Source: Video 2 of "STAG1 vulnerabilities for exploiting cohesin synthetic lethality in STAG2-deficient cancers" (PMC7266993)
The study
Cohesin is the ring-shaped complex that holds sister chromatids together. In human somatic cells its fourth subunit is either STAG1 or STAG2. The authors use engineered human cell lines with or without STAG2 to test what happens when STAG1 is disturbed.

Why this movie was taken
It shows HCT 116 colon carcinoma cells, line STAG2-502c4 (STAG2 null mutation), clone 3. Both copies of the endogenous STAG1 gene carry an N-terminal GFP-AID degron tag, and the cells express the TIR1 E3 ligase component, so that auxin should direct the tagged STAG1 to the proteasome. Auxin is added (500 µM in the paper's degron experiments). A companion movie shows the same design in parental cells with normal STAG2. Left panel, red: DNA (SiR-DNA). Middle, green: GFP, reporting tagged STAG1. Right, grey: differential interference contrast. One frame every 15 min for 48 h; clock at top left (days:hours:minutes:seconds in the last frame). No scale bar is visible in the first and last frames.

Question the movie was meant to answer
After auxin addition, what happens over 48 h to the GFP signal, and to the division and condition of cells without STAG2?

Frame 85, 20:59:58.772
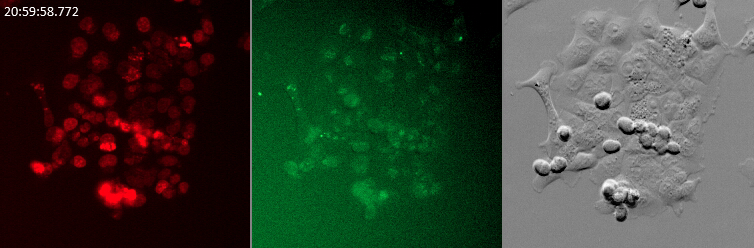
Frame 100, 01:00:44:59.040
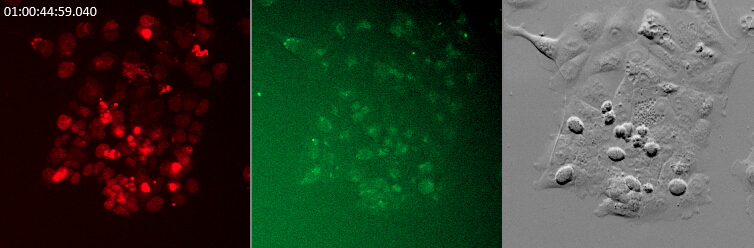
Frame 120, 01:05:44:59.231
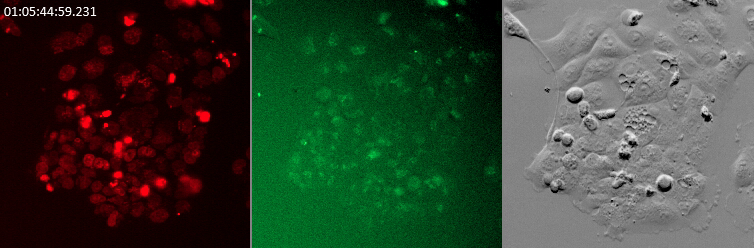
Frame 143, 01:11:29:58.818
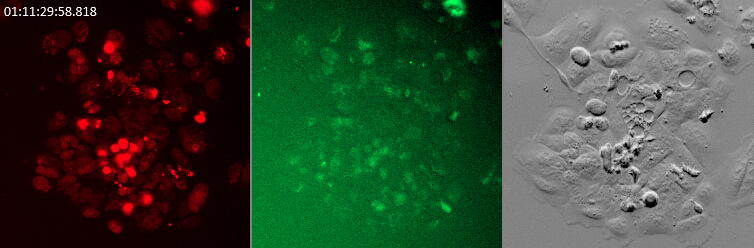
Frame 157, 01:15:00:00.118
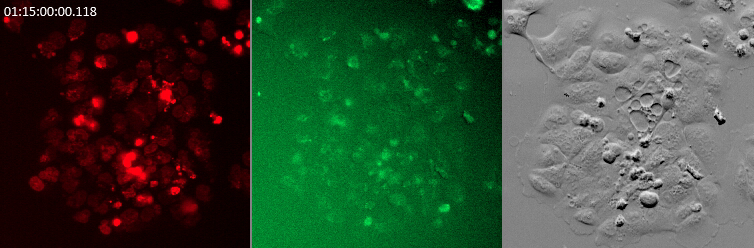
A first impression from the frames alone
Foam of small vacuoles appears to coarsen into a few giant bubbles in living cells, beside an unusually large, dim DNA area. Seen: interior cells look vacuolated by about 21 h. A honeycomb of small vacuoles is clear around 25-30 h, and by about 37-41 h fewer, much larger round bubbles occupy the same region and last to 48 h. In the close-ups a very broad, faint DNA disc lies next to them (about 37-43 h), far larger than neighbouring nuclei. Known: HCT 116 carries mutant KRAS, and strong RAS/Rac signalling can cause macropinocytic vacuolation (methuosis); PIKfyve failure also swells endosomes. Inference: failed mitosis without both STAGs may produce giant or fused cells with deranged endosome traffic. The background does not predict this, and the earlier notes report no vacuoles this large in the companion parental sheet.

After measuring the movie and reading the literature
Tiny vacuoles merge into giant bubbles in cells
In one colony dying after losing both versions of a chromosome-glue protein, four to six flat cell areas hold large bubbles by the end, and the one cell followed from the start went from fine foam to a bubble wider than a nucleus without any division being seen.

What cannot be tested comes first. There is no membrane dye, fluid tracer or z-stack, no untreated STAG2-null movie and no second clone. The cause and organelle identity of these bubbles are inference.

The bubbles themselves are there. One flat cell in the upper centre shows a fine honeycomb at 21-30 h, medium bubbles at 31-37 h and a giant bubble with satellites from about 39 h. Heights of 7-9 pixels at frame 132 become 24-32 pixels at 165-193, with no steady growth after 165. By the Fig S3E bar that is roughly 8 to 26 um. By eye, 4-6 cell territories hold bubbles at 43-48 h, but the full sequence was followed in only one. Two candidate mergers were seen, in two cells, each between frames 30 minutes apart. None appears in 17 viewed frames of the parental movie, which is crowded and has few deaths, so it is not a matched control.

Two parts of the first reading change. The broad dim 'DNA disc' separates at frames 71-75 into an ordinary-sized nucleus and a granular zone over the foam, and later overlies the largest bubble. This is a judgement from shape. Intensity does not settle it: lumen contrast is weak and vanishes by frame 187, and foam red at frame 74 lies between two patches outside it.

Failed mitosis does not fit the one cell traced. It was already among the dimmest nuclei at frame 1, with ordinary area, and showed no rounding in frames sampled every 15-30 minutes to frame 79. Mitotic neighbours hide its nucleus for about 4 h, so identity across that gap is inferred. Histories of the other 3-5 territories were not traced.

The best reading, at about 40%, is stress vacuolation of endolysosomal or phagosomal kind among dying neighbours. Bright DNA-positive debris lies on or beside 2 of 3 cells examined, but clean engulfment was seen in none, and the foam cell turned granular before most local deaths. Macropinosome fusion, dye or light stress and extracellular gaps remain open.

The paper describes mitotic arrest, death and abnormal exit; its 48 h still shows the bubbles unlabelled. Nearest known is fusing vacuoles in drug-treated colorectal cells, then giant vacuoles in engulfing senescent cells. Only the setting is new. Useful next tests are STAG2-null cells without auxin, a dextran pulse and z-stacks.

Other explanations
1. Macropinocytosis/methuosis-type vacuolation in a KRAS-mutant line (about 20%). For: small bubbles becoming few large ones, as in published colorectal cells. Against: only 4-6 territories, over a day; no ruffling resolved; no clear host rupture by 48 h. Needed test, fluid tracer: cannot be run.
2. Dye, light or an already sick cell, independent of cohesin (about 15%). For: SiR-Hoechst can cause DNA damage; the foam cell was unusually dim from frame 1 and somewhat granular early. Against: the control had the same dye and design without vacuoles, but at other density. Needed test, STAG2-null cells without auxin: no movie.
3. Failed mitosis making a giant or fused cell that vacuolates, the first reader's inference (about 5% for the traced cell). Against: no rounding seen in 1 of 1 traced cell. Untested for the other 3-5 territories, whose histories I did not trace; a micronucleated-looking area lies at the right vacuole in frames 108-118.
4. Fluid gaps or domes between or under cells (about 10%). For: widefield only. Against: bubbles begin as many granules within one cell outline. Needed test, z-stack: cannot be run.
Other: about 10%. Imaging artefact rejected: bubbles persist for hours, move with cells and keep correct DIC relief.

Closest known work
Nearest: PMC6169148 (passages read). Tubeimoside-1 induces fluid-filled vacuoles in colorectal lines that gradually fuse, fewer and larger; lucifer-yellow positive. Fusion shown in SW480; HCT116 used for viability. Same: coarsening by fusion in the same tumour type. Differs: drug, minutes to hours. Left as new: only the setting, STAG2-null HCT 116 with STAG1 degraded, one colony.
PMC10669708 (passages read): senescent p53 wild-type MCF7 cells engulf neighbours and keep one massive, seemingly empty vacuole for 12-15 h with dilute cell-derived content. Differs: one vacuole per engulfed cell, no fusing foam.
PMC9632905 (term search, no match; abstract): engulfment by senescent tumour cells.
PMC5531830 (passages read): earlier STAG1/STAG2 paper with clone 502c4; 'vacuol' search gave no vacuole passage.
PMC5962532 (passages read): SiR-Hoechst causes DNA damage response and G2 arrest.
PMC6150535, PMC10803372 (abstracts only): PIKfyve-type vacuolation.
A STAG/vacuole search gave no direct match.

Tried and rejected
Template detector: invalid; about 80 hits at frame 1 in both movies, and it missed obvious giant bubbles. Its total counts did not separate the movies early (81 versus 80 at frame 1) and were only modestly higher late (210 versus 140 at frame 192); not used either way.
Circle fitting: latched onto rounded cells and edges; replaced by line profiles at hand-picked centres, which are not blind.
Texture: gave no independent support. The foam-window value was highest at frame 50 (20.7), with a rounded cell in the window, and 12-19 in the foam period; control windows (maximum 9.7-10.6) were filtered for rounded cells and the foam window was not. Control median texture was higher than main.
Red patches at frame 74: foam 56 lies between two outside patches, 46 and 74, so they do not show foam-specific red signal.
Segmentation at frames 5, 25 and 42 merged nuclei; only frame 1 is used. GFP over the vacuoles: uneven, rising background, no conclusion.
Giant-nucleus reading rejected on morphology, not intensity.

